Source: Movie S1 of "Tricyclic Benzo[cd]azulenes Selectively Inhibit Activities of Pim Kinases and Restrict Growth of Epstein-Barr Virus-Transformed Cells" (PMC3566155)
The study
The authors synthesise small molecules called benzo[cd]azulenes, test them as inhibitors of the Pim family kinases, and examine what they do to cultured cells, including survival, proliferation and migration.

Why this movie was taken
It is the vehicle control of a scratch wound assay on PC-3 human prostate cancer cells; a companion movie shows cells given compound 1a. In the assay as described, confluent cells receive 0.1% DMSO and are scratched two hours later with a 200 µL pipette tip. The images are greyscale transmitted light, with no fluorescent marker. Single panel: a bright vertical band between two darkened side regions. The shading looks like a software overlay marking the initial scratch, but the paper does not explain it; its outline is the same in the first and last frames. The printed clock runs from day 0, 0:00 to day 1, 22:00 (46 h), about 2 h per frame if evenly spaced. Scale bar 300 µm.

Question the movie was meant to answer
How do DMSO-treated PC-3 cells behave around and within the scratched area over time?

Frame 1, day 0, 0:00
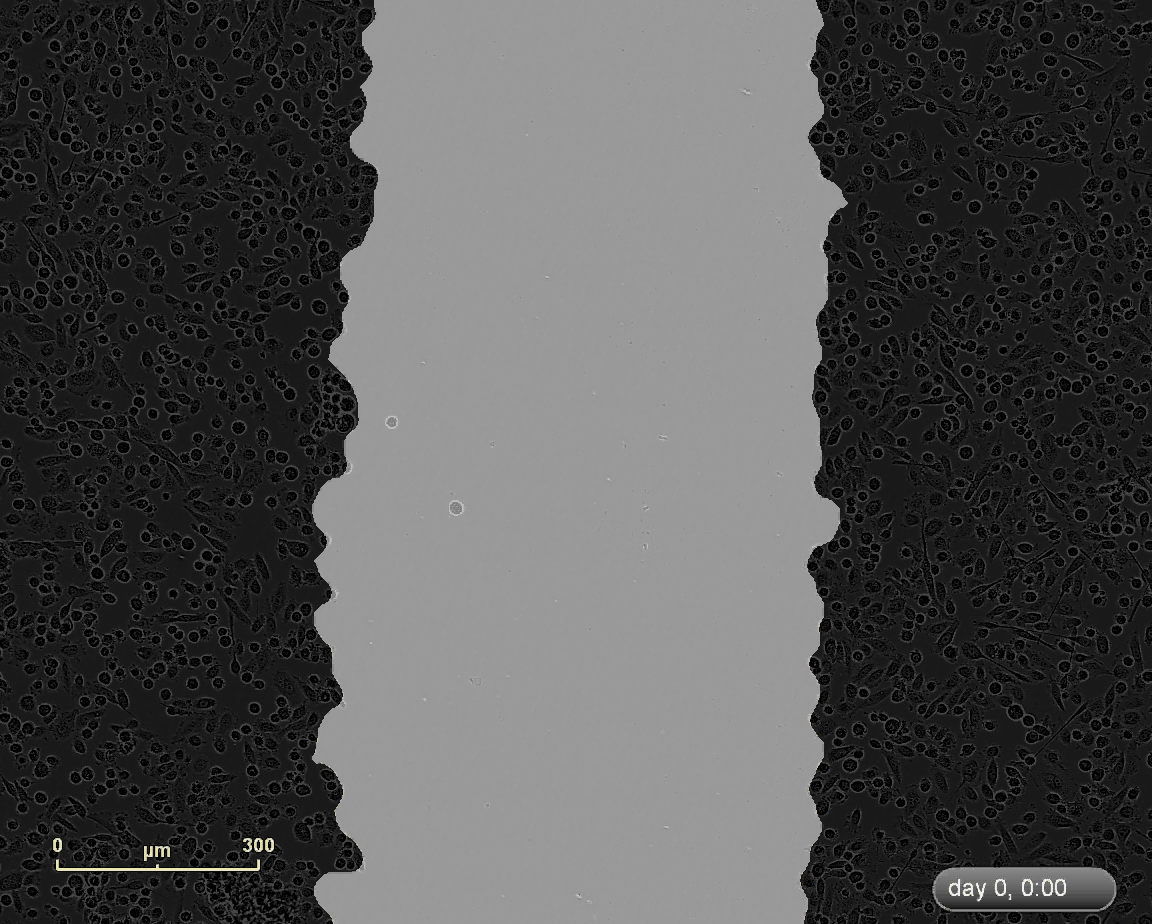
PC-3 cells come from a bone metastasis of human prostate cancer and, in other work, lack PTEN and functional p53 and adhere weakly to one another, partly through loss of α-catenin. They can therefore enter free space largely as individuals: actin polymerisation pushes out a lamellipodium, new integrin adhesions grip the substrate, and myosin contraction pulls up the rear. Pim kinases are constitutively active serine/threonine kinases linked elsewhere to survival, proliferation and motility. DMSO should leave them uninhibited, so this movie sets the baseline for compound 1a. Over 46 h, division could also help fill the gap, and cell counts alone would not separate it from migration.

At this moment the wound is fresh and essentially cell-free, roughly 700 µm across, with only two rounded cells, probably dislodged, lying in it. The margins are ragged, and no cell has clearly extended into the space. The flanking population is dense but not a sealed epithelial sheet: spindle-shaped, spread cells are mixed with many round ones, with bare substrate between them. The round cells could be incompletely spread, loosely attached or in mitosis; they are probably too numerous for mitosis alone. A clump of small round bodies at one margin may be cells damaged or pushed together by the tip.

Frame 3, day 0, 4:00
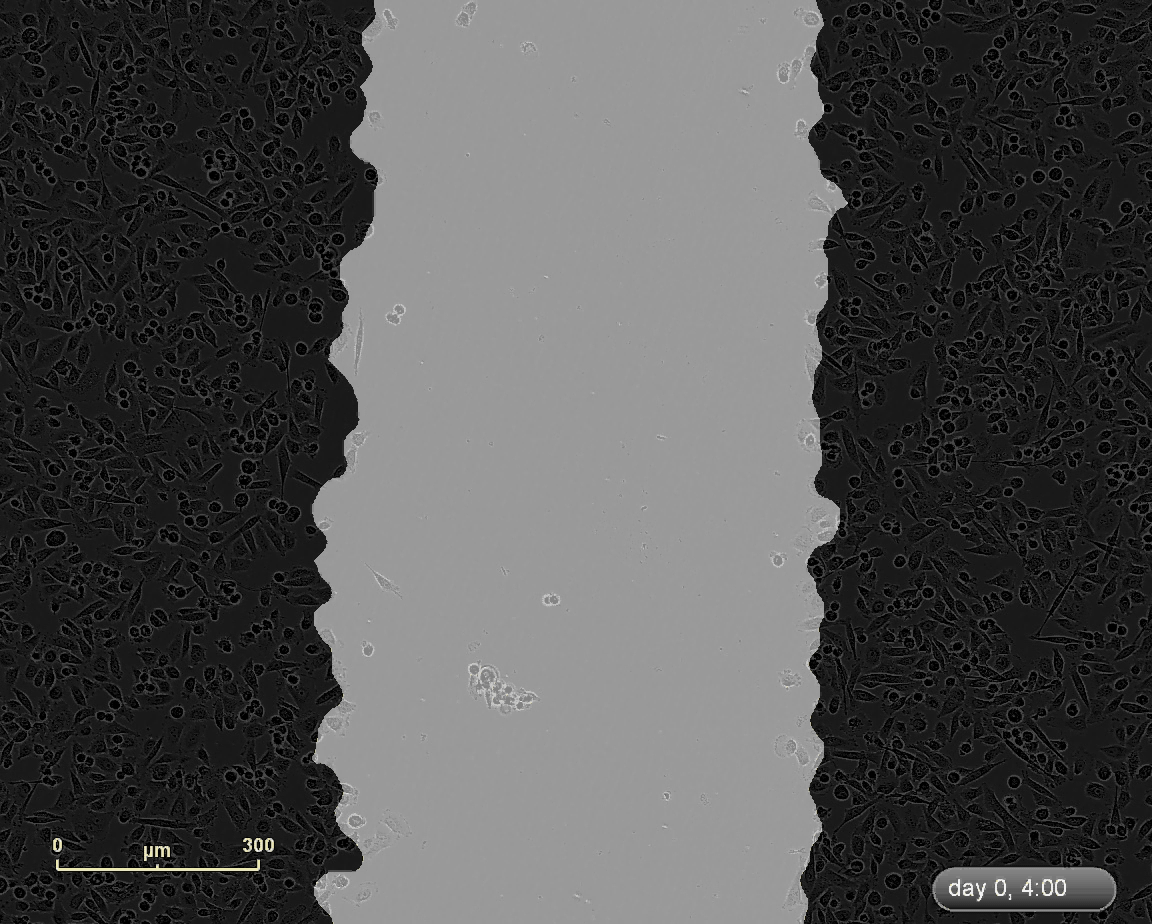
The PC-3 cells are regaining grip on the substrate and starting to move. In both flanks many round cells have become spindle-shaped or polygonal, mostly within the first two hours, which favours the earlier reading that they were incompletely spread rather than mitotic. Integrin adhesions and actin-driven protrusion probably underlie this; handling and scratching may have made cells retract. Rounded pairs remain, and some could be recent daughters.

Only then do a few cells cross each margin, mostly by tens of micrometres and more by 4:00 than 2:00. They go singly, with gaps between them, as expected for weak cell-cell adhesion; one elongated cell lies parallel to the edge, so polarity is not uniformly inward.

The marginal clump and the two original round cells had gone by 2:00, when a clump appeared mid-wound. It was probably carried there by medium, possibly from the margin, so it is not evidence of migration. Most of the wound remains open.

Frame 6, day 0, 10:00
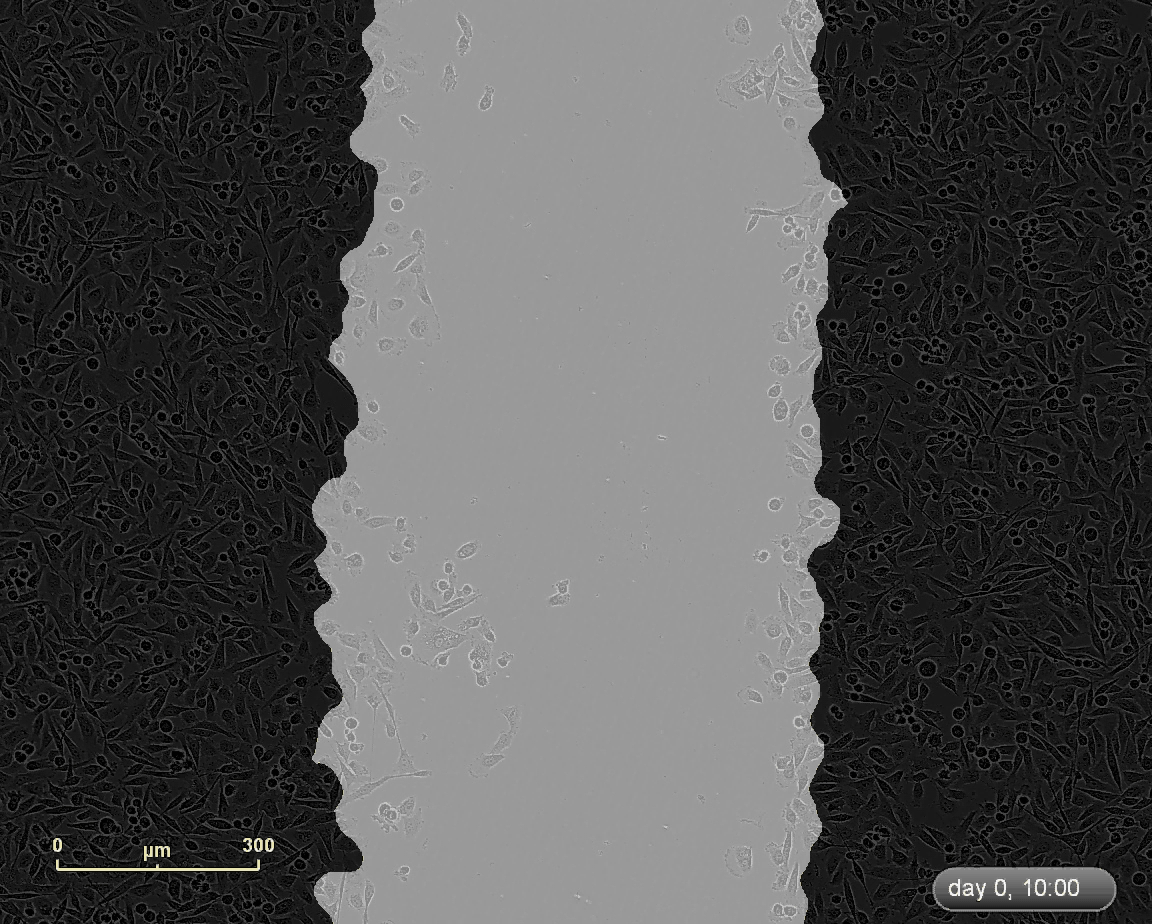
The PC-3 cells have moved from regaining grip to invading the gap, still as loosely associated individuals. Both margins now carry a broken fringe of cells, mostly within about 50-120 µm of the original edge, with thin, fan-like lamellipodia on some leaders and long processes on others. Actin-driven protrusion with integrin adhesion probably powers this. Advance is uneven: along one margin, a stretch that bore broad spread cells at 8:00 is nearly bare at 10:00, while cells just beside it reach about 150 µm. A denser group farther along the same margin loosens without falling back. Cells therefore probably slip sideways or withdraw individually rather than hold a shared front.

The mid-wound clump was still compact at 6:00, loosened by 8:00 and has now broken into spread, spindle-shaped cells. This corrects the earlier suggestion of damaged cells: many were viable, and they now seed the gap from within, so not all cells there crawled from the margins.

In the flanks, cells elongate further and cover most of the substrate that was bare at the start. Rounded cells and pairs persist, but division cannot be resolved at 2 h sampling. The central gap remains largely open.

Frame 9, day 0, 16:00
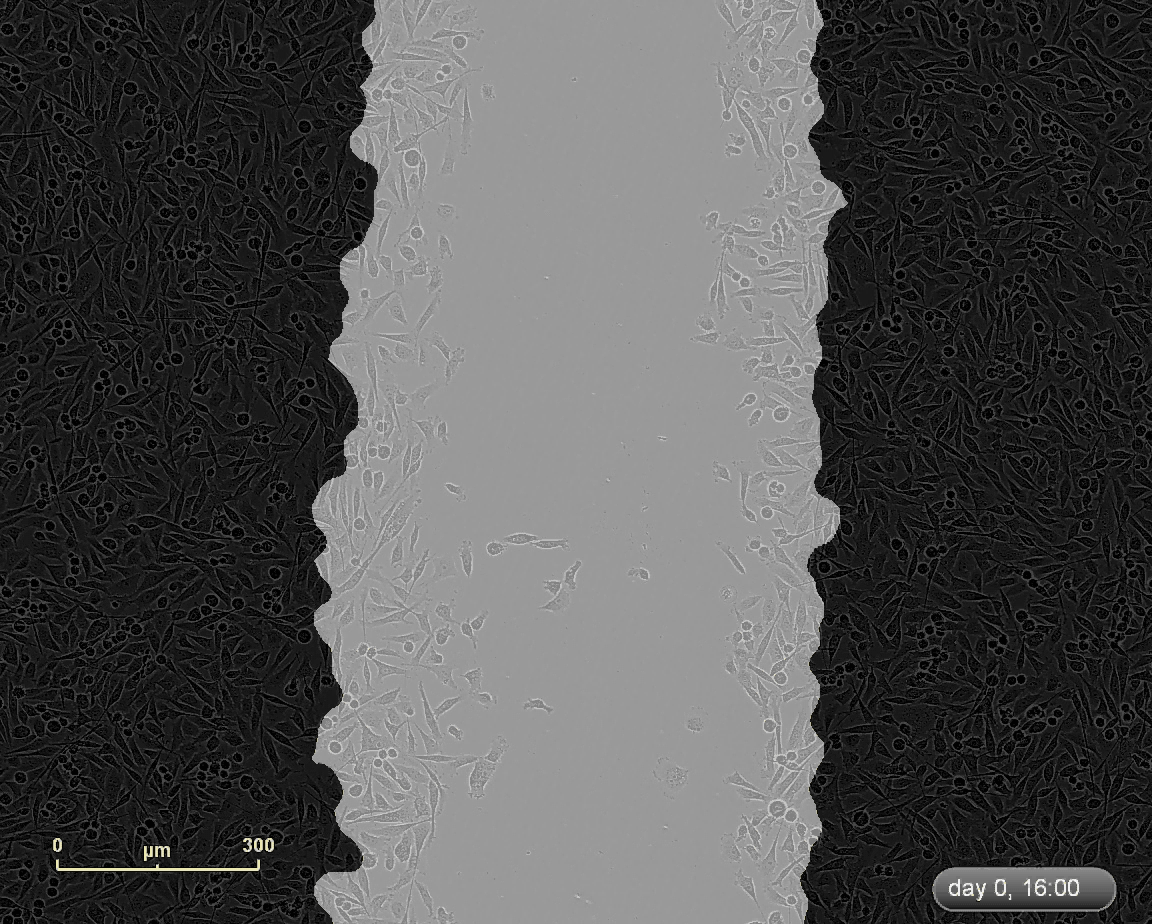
The PC-3 cells are now filling the wound from both flanks, as followers crowd in behind the leaders. Loose belts replace the broken fringe, reaching about 100-180 µm beyond the original margins and leaving roughly 400 µm open between them. Most thickening comes after 12:00. So many cells appear within hours that migration from the flanks probably dominates over division of the pioneers. The flanks are not visibly depleted, perhaps because spreading and division compensate there.

The leaders still move singly. One small cell, probably the same one throughout, leaves a margin and travels about 180 µm toward mid-wound in 6 h, near 30 µm/h. Many belt cells are elongated, some perpendicular to the wound edge and others oblique or parallel, so polarity is only partly aligned. Large round cells within the belts could be in mitosis.

The former clump has dispersed: some cells now merge with the advancing belt, while a few elongated ones remain ahead of it, so the clump fills the gap less than its early position suggested.

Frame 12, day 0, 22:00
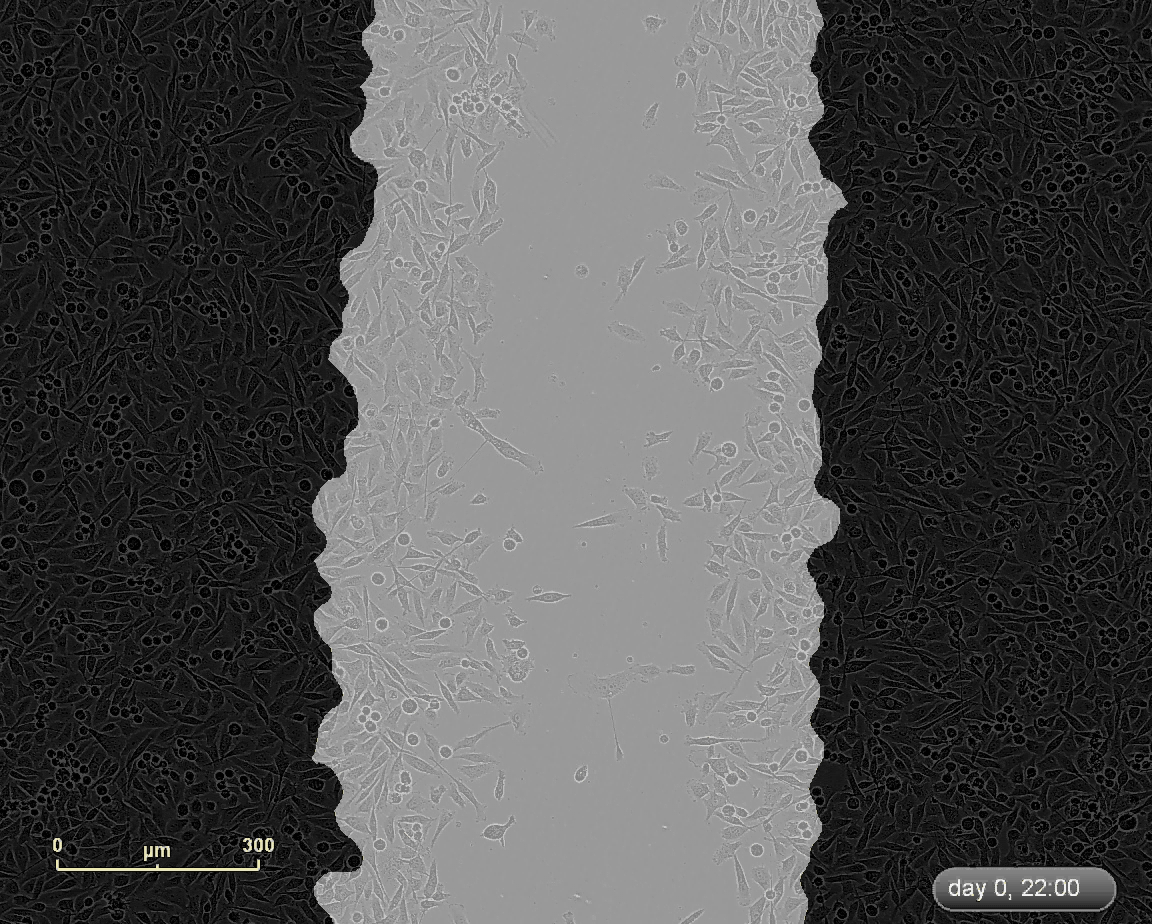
The PC-3 cells keep narrowing the wound from both sides by the same loose, individual migration. The belts now reach roughly 200-270 µm past the original margins along most of the wound, leaving about 250-280 µm between them and more at one end. Each front advances about 5-15 µm/h, slower than some single cells, as expected if individuals pause and turn.

One scout, probably the same cell throughout, moves about 60 µm inward between 18:00 and 20:00, then barely advances. A broad, flat cell ahead of the belts travels largely along the wound, trailing a long thin process by 22:00; its rear adhesions are probably slow to release. No belts have met.

The flanks stay densely occupied, so division and spreading may replace emigrants. Large round cells within the belts could be mitotic. However, the dozen or so round cells that appear together in one belt between 20:00 and 22:00 more likely settled from the medium, because so many divisions would rarely coincide.

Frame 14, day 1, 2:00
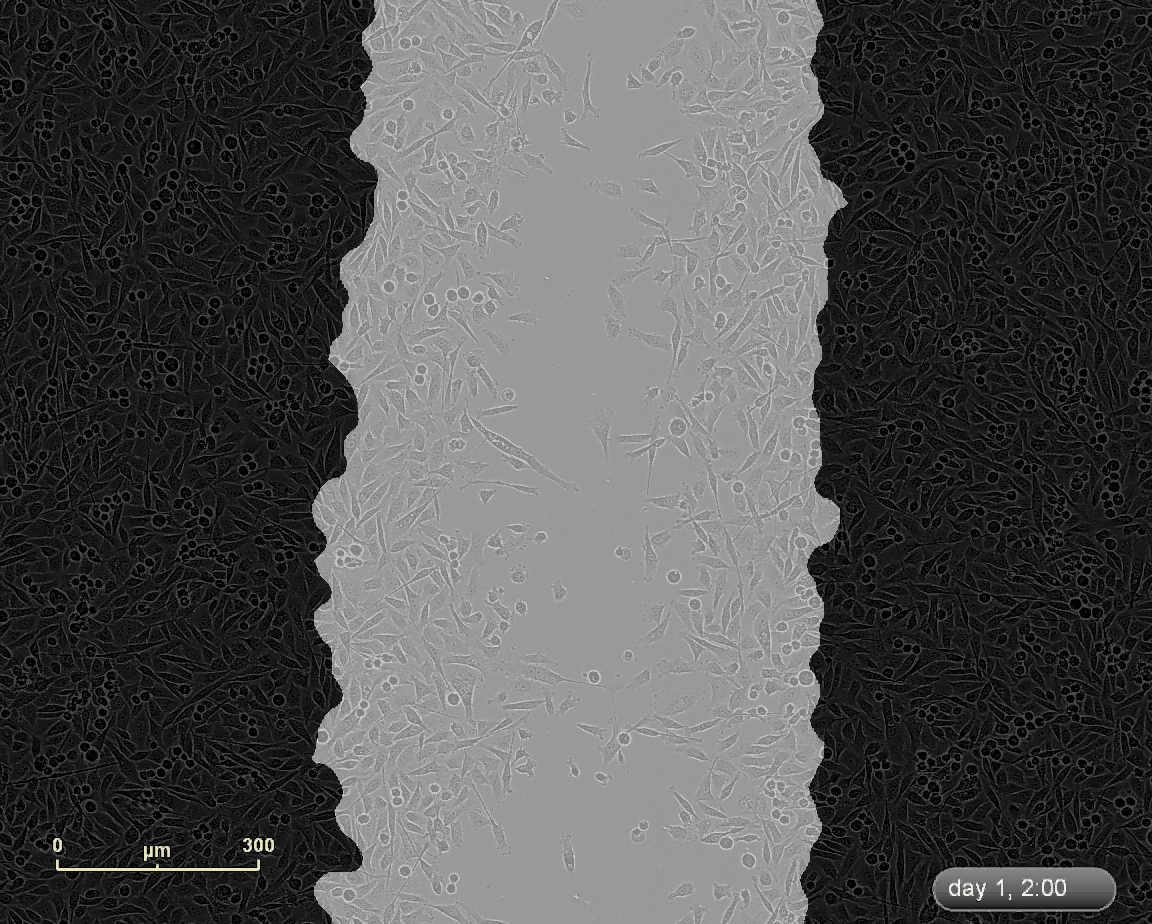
The PC-3 cells are overtaking their own scouts and have largely reduced the gap to about 150-200 µm, wider at one end. Fronts advance unevenly, roughly 10-15 µm/h where faster, as followers fill around earlier pioneers, particularly from one flank.

The broad, flat cell itself makes the first tentative bridge: at 0:00 its body is nearing one belt while its processes touch elongated cells on the other side. By 2:00 the body has moved a little over 100 µm toward that belt since 22:00, drawing out long thin processes that meet at a branch point left in mid-wound. The bridge is therefore mostly one stretched cell, its trailing processes probably retraction fibres, and not a stable junction between the two populations; weak cell-cell adhesion would favour this. A long leader, perhaps two overlapping cells, pushes its tip about 50 µm inward while its rear hardly moves, so protrusion outpaces rear release.

The cluster of round cells seen at 22:00 thins by 0:00 and is mostly gone by 2:00; smaller groups appear elsewhere, and those in the flanks also rearrange. This favours loosely attached cells drifting, settling or spreading over synchronous mitosis, though some pairs could be daughters. The flanks remain densely occupied.

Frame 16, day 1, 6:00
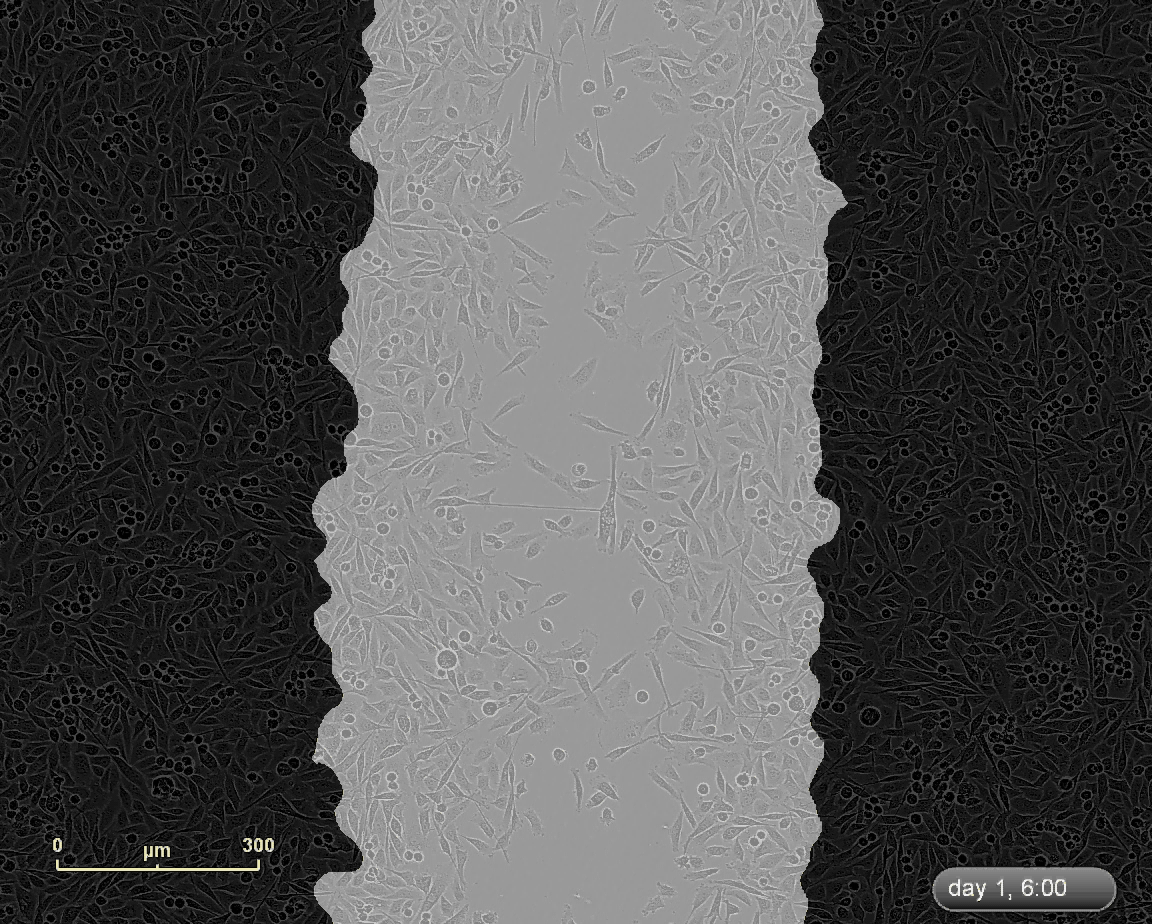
The PC-3 cells are breaking the continuous gap into irregular pockets, as scouts and followers from both sides occupy mid-wound. By 6:00 many openings are only about 50-150 µm wide, though one end stays near 250 µm. Near the earlier bridge, spread cells again nearly connect the belts, but spaces remain between them.

The long leader probably crosses most of the remaining gap: at 4:00 a broad, granular body near its former tip already trails a thread of about 120 µm, and by 6:00 this body lies beside the opposite belt with the thread drawn straight to nearly 200 µm. The far end runs into a spindle-shaped cell on the starting side. The thread could be a retraction fibre, held by adhesions released too slowly as myosin pulls the body forward, or a tether between the two cells.

One unusually large round cell, about 30 µm across, stands within about 40 µm of where a broad, granular spread cell lay at 4:00. If they are the same, a large, perhaps polyploid cell has rounded up, either for mitosis or because it is dying. A few knobbly bodies elsewhere suggest blebbing, but death cannot be confirmed without a marker. The flanks remain dense.

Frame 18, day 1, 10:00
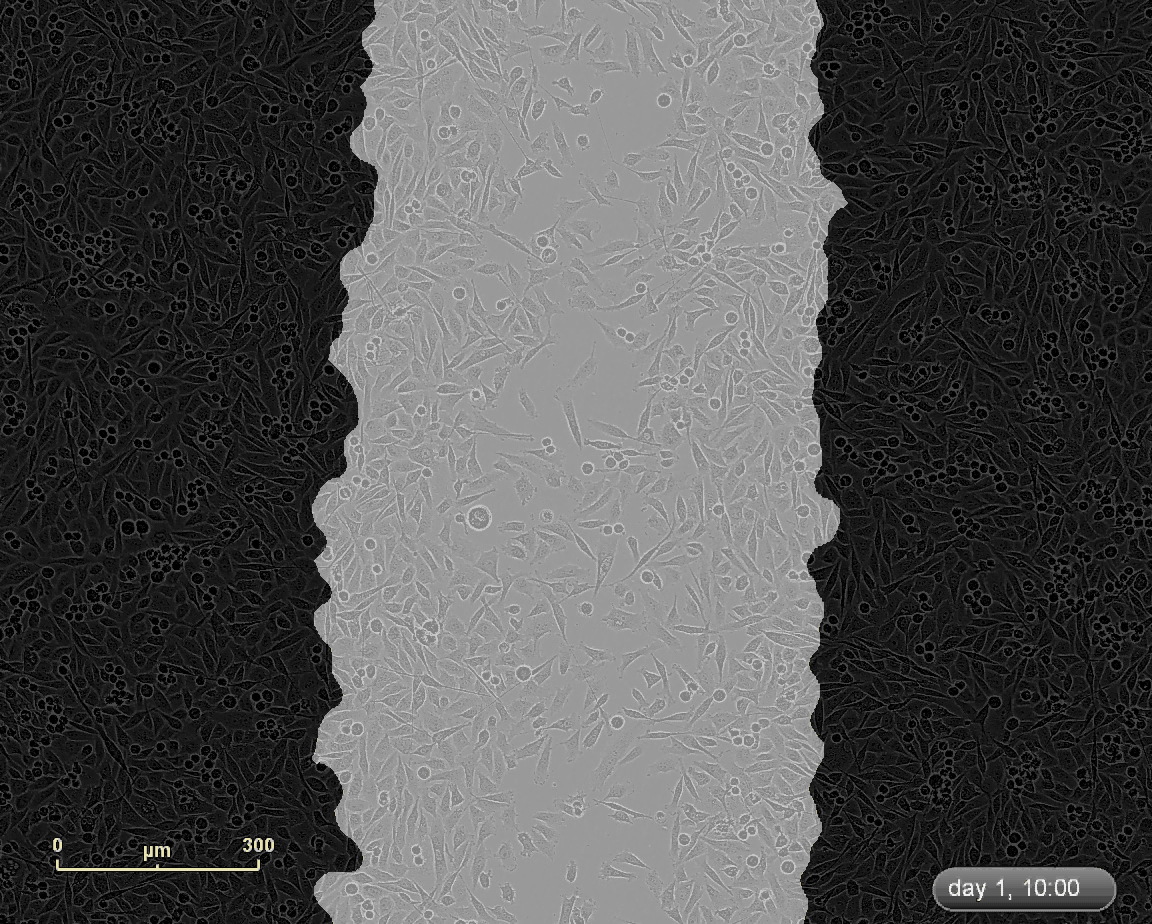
The PC-3 cells are now joining their two populations into a loose network across the middle of the wound. Spread cells with short gaps between them span it along much of its length, without any sealed sheet. Openings of roughly 100-150 µm remain to either side of this bridged stretch. The end that lagged at 6:00 is still the most open, but several scattered cells now occupy it. Cells probably have less free substrate to enter, and continued singly arriving followers explain the infilling better than a coherent front.

The long thread persists at 8:00, thinner and swung obliquely as the granular cell at its leading end moves along the wound; it still runs back to the spindle-shaped cell on the starting side. By 10:00 it is gone. The link therefore lasted at least 4 h and was temporary; a released retraction fibre and a broken tether both fit.

The giant round cell has become a knobbly, many-lobed body at the same site by 8:00, with two lumpy balls close by at 10:00. Blebbing and fragmentation during death fit, but an abnormal multipolar division is not excluded. A second giant round cell, about 35 µm across with internal structure, appears some 200 µm away at 10:00 and is probably a different cell. Several isolated round pairs lie mid-wound; they could be recent daughters, but drifting doublets look the same. The flanks remain dense.

